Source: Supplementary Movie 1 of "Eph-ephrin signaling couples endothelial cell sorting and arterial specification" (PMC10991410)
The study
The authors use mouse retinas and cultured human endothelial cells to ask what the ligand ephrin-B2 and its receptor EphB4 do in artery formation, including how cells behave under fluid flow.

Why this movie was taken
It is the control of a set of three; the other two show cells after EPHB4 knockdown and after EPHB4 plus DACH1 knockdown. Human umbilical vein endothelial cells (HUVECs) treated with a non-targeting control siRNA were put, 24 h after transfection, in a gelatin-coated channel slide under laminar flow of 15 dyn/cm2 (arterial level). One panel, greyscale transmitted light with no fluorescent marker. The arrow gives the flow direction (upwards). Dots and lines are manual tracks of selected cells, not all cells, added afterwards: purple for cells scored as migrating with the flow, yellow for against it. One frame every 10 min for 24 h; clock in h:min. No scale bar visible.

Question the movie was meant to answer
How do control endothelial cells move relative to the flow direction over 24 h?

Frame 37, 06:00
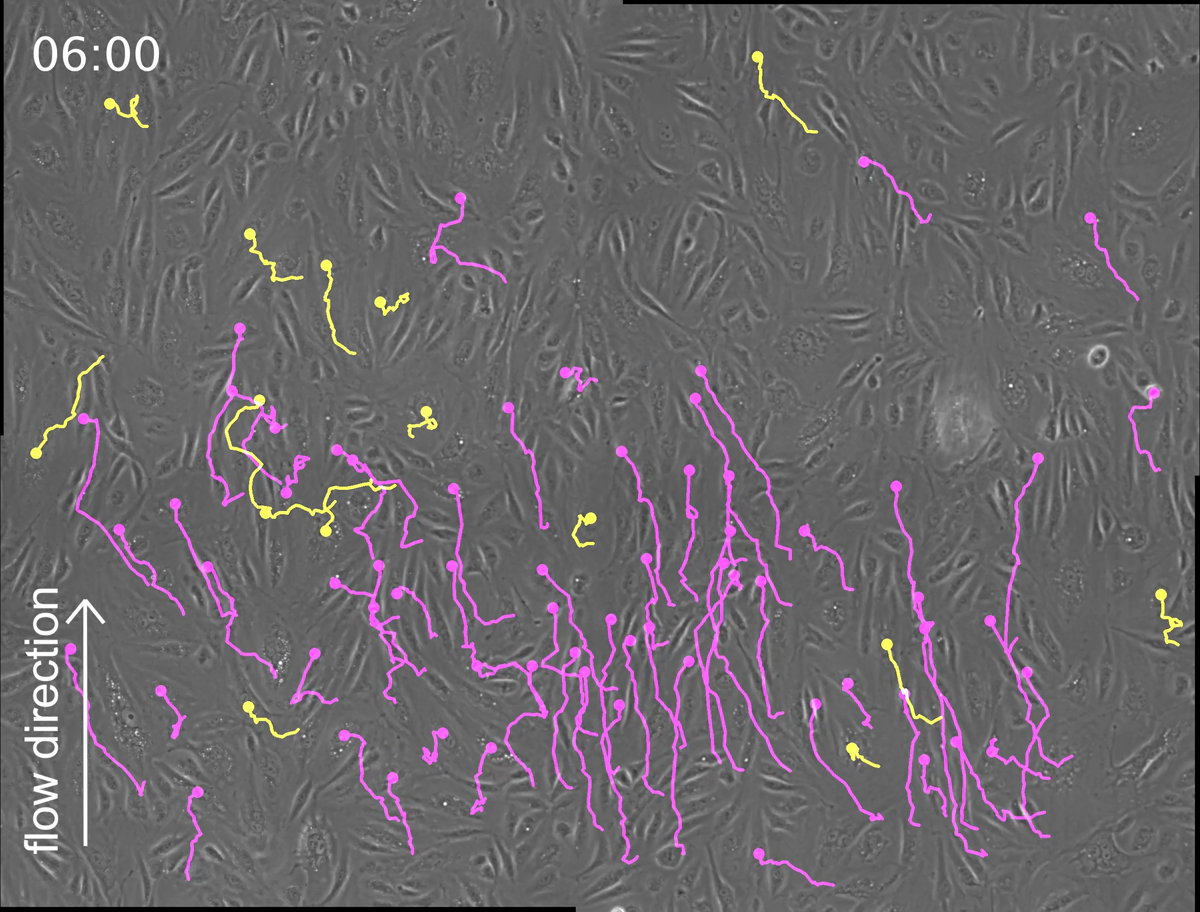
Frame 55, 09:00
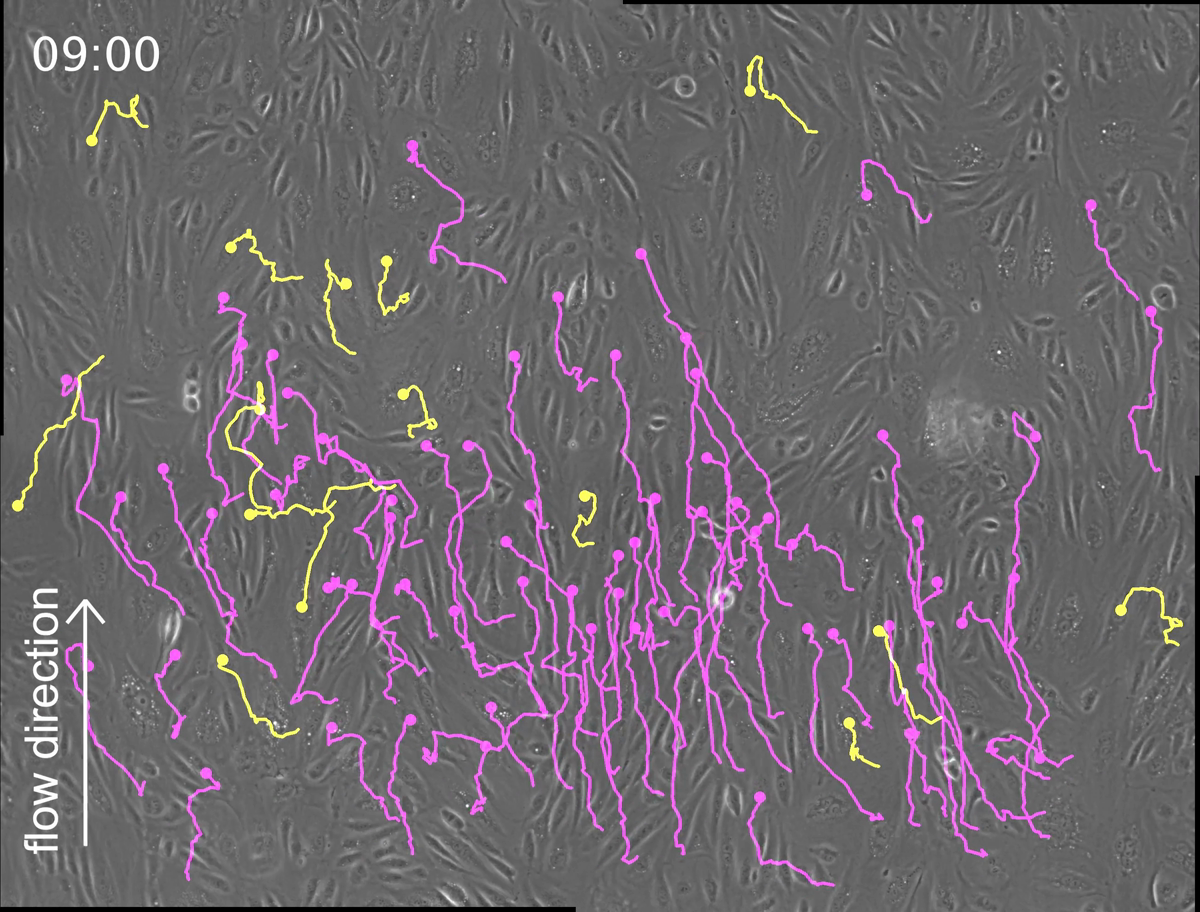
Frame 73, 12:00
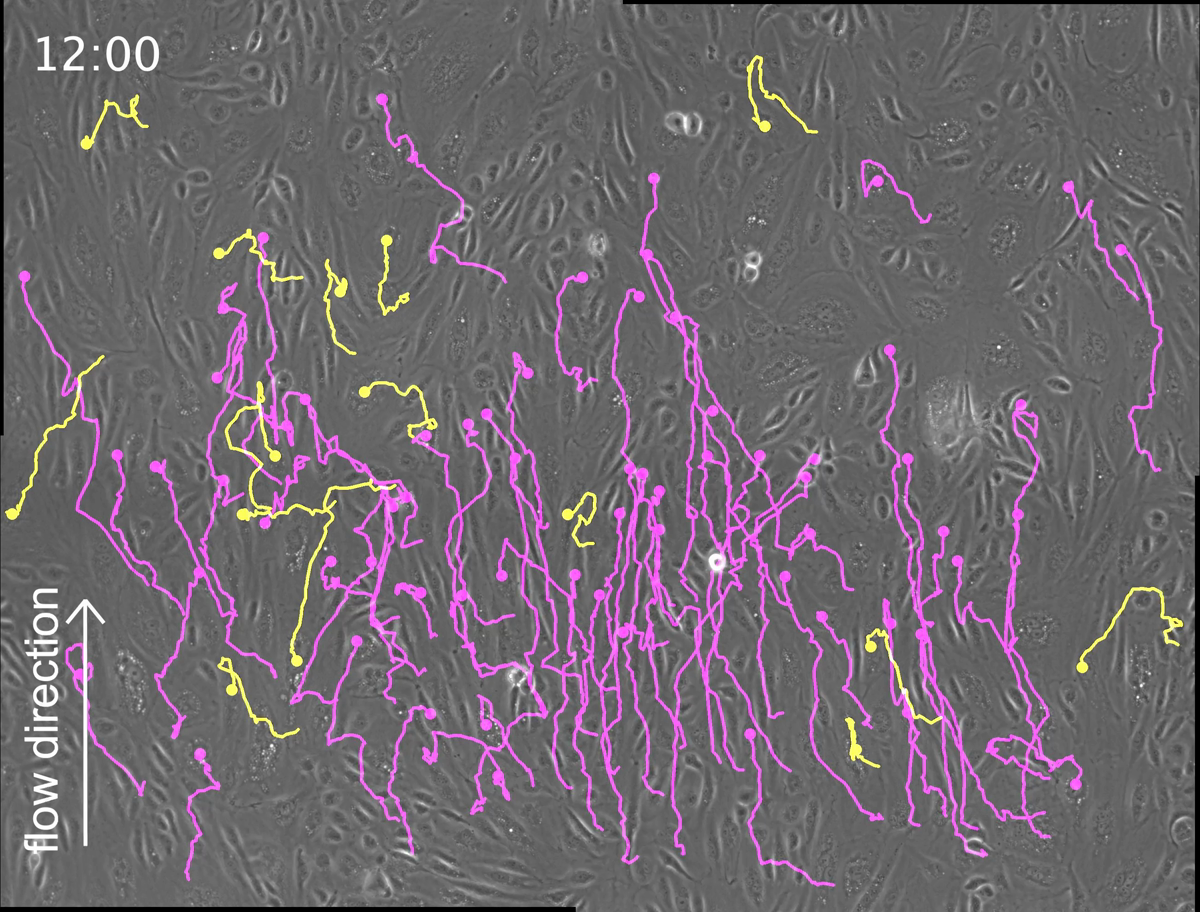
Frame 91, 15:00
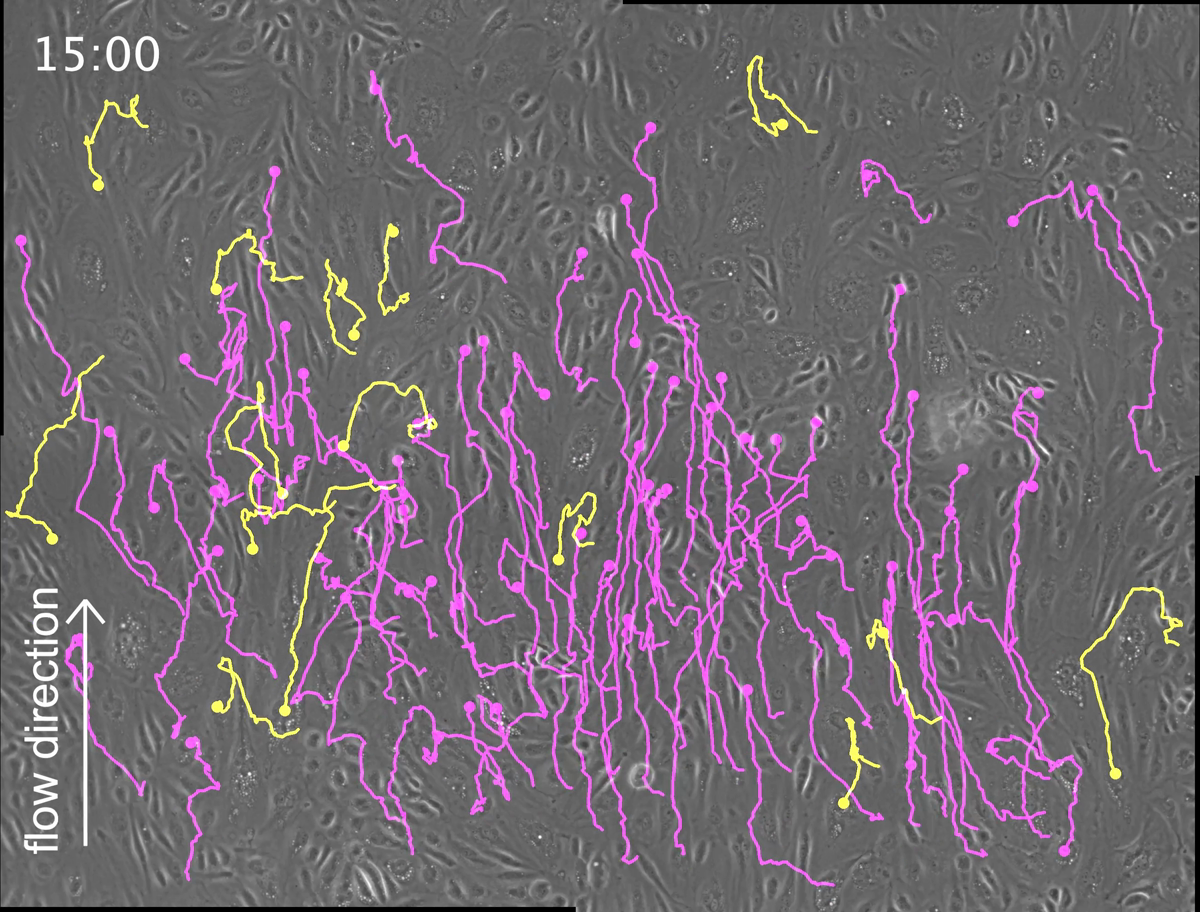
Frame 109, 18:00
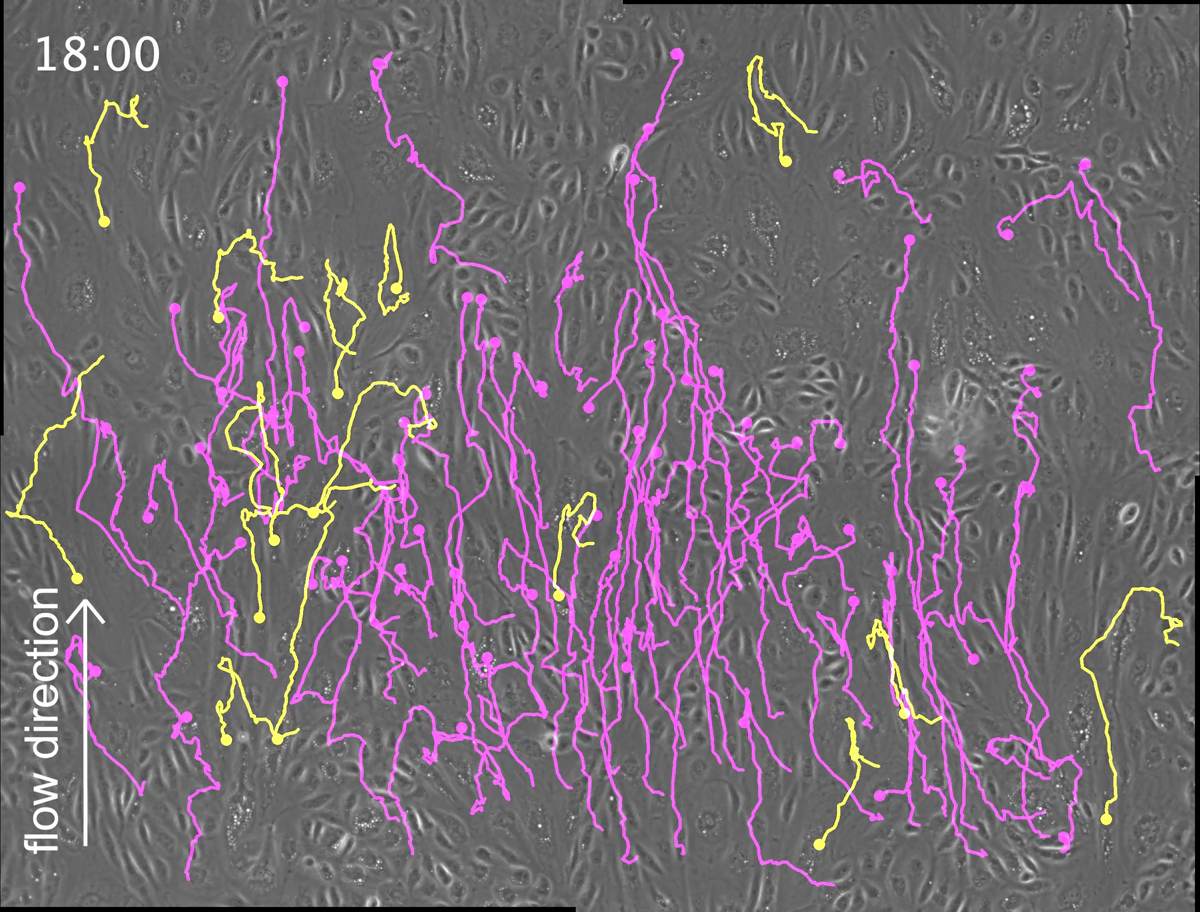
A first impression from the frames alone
The population bias decays with time while upstream crawling emerges and persists. Seen: with-flow tracks lengthen fastest at 03:00-06:00 and slowly after about 15:00, with more stalls and retreats. Against-flow cells turn upstream mainly between 06:00 and 12:00, then mostly keep going. Shear is stated to be constant. Inference: these may be one process, a gradual shift of the sheet's preferred polarity from downstream toward neutral or upstream as it densifies, matures junctions or adapts. Flow-guided direction is known to depend on cell density and shear in culture, so a 24 h average could mix two regimes. Simple jamming should slow both classes equally, which is not what the tracks suggest, although scoring by movement favours that contrast.

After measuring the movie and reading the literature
Cells' downstream drift fades over 24 hours
In one film of human vessel-lining cells under steady flow, the sheet first creeps downstream and then loses almost all of that bias by 24 hours; only a marked minority clearly turns upstream, whereas in the one matching film with EPHB4 silenced most of the sheet appears to reverse late.

What could not be tested comes first. Drift in the EPHB4-silenced movie has no valid measurement: two attempts failed their own controls, and one hinted at a downward slide of 20 px in mid-movie. Each condition is one movie. Cause is untested.

The fading of downstream bias in the control is real. A mark on the slide shows about 30 px of downward drift in the first 7-8 h. With it removed and the drawn tracks masked, unselected texture moves downstream at 16-18 px/h for 6 h and then declines to 0.8+-0.7 px/h by 22-24 h. The method recovers a synthetic shift exactly.

Upstream crawling is real in the marked cells. Of 15 yellow cells, 13 first went with the flow and 11 had their furthest point at 6-12 h; late, 11 of 13 well-linked cells were still going upstream, at less than half their peak speed.

Are these one process? In the control the counts argue for caution. Only 6 of 54 well-linked purple cells go upstream in the last 6 h, 21 still go downstream, and 27 hardly move. Yellow cells also differ from the texture around them, and only 4 of 20 blocks point upstream at the end. So the control shows loss of bias with slowing, plus a turning minority, and not a sheet that comes to prefer upstream. Colours were assigned by end position, and my purple linking is incomplete, so two fixed classes are not proven either.

The other movies keep the shift idea alive. In siEPHB4 all 20 blocks point upstream at 20-24 h, and 17 of 36 well-linked purple cells retreat against 4 advancing. With DACH1 also silenced, bias holds to 16 h, then 10 of 20 blocks turn.

Density and alignment do not explain it simply. A rough density proxy rises in all movies, but the control has the most and reverses least, and locally denser blocks mostly move faster downstream. End alignment is equal in the two knockdown movies, which reverse to different extents.

The paper reports the turning, 25% in controls and doubled without EPHB4, scored by position at 24 h; its Fig. 8 and Supplementary Fig. 9 plot no bias against time. Density-dependent with- or against-flow migration is known in lymphatic cells, as cited in PMC13731646. What is left is the time course in unselected cells. Deciding tests: fixed fiducials, the authors' replicates, several seeding densities and blocked division.

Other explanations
1. General slowing or crowding without a change of preference: about 25% in the control. For: 27 of 54 well-linked purple cells are near-still late; yellow cells slow from 14.1 to 6.2 px/h; incoherent speed falls. Against: directional bias falls far more than speed; siEPHB4 against-flow speed is kept (15.9 to 17.0 px/h).
2. Two populations, a turning minority and a non-turning majority (the paper's framing): about 20%, raised after the counts. For: yellow 11 of 13 upstream v purple 6 of 54; yellow cells differ from their neighbours. Against: the colours were assigned by end position, which builds in a contrast; bias falls field-wide.
3. Drift or overlay artefact: <3% for control and double knockdown (fixed marks); about 10-15% as a major contributor to the siEPHB4 late reversal, where drift is unmeasured. Sideways velocity there settles by about 8 h.
4. Falling shear from pump or clogging: not testable here; would explain control decay, not an upstream reversal.

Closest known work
PMC10991410 (source, passages and figures opened): same movies, single-cell turning, EPHB4/DACH1 dependence; scored by end position. 
PMC13731646 (opened): the nearest outside result. Its introduction cites earlier work that lymphatic microvascular cells go with flow at low density and against it at high density; its own data show microvascular cells moving against flow in shear gradients, promptly, with slowing, FAK-dependent; constant shear of 10 and 40 dyn/cm2 gave no change of direction. It says macrovascular cells do not show reverse migration to gradients in the same way. Differs: gradients, other cells, no slow switch within one film. 
PMC4798962 (opened): HUVEC plated confluent, 4 h at 2 Pa, fixed; Wnt5a/Wnt11 loss increases polarity against flow. Differs: no 24 h live time course in the passages read. 
PMC3798183 (abstract only): confluent cells polarise against flow. 
Left as new: only the time course of the bias in unselected HUVEC and its comparison across these three movies.

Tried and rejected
First dot-linking lost purple cells; a stricter one explains 94% of yellow but 60% of purple line in control, 65% in siEPHB4, 76% in double. Re-linking timed out or failed. Sparse matching was jittery. First control run failed, rerun in a check: synthetic shift passed; agreement with yellow dots only moderate (r 0.39, 0.43, 0.21), with local values more downstream than the dots in every 4 h bin. Static-pattern drift failed validation. Automatic search for fixed marks found only overlay or tile features and did not recover known marks. Density proxy not validated against hand counts. No pixel size.

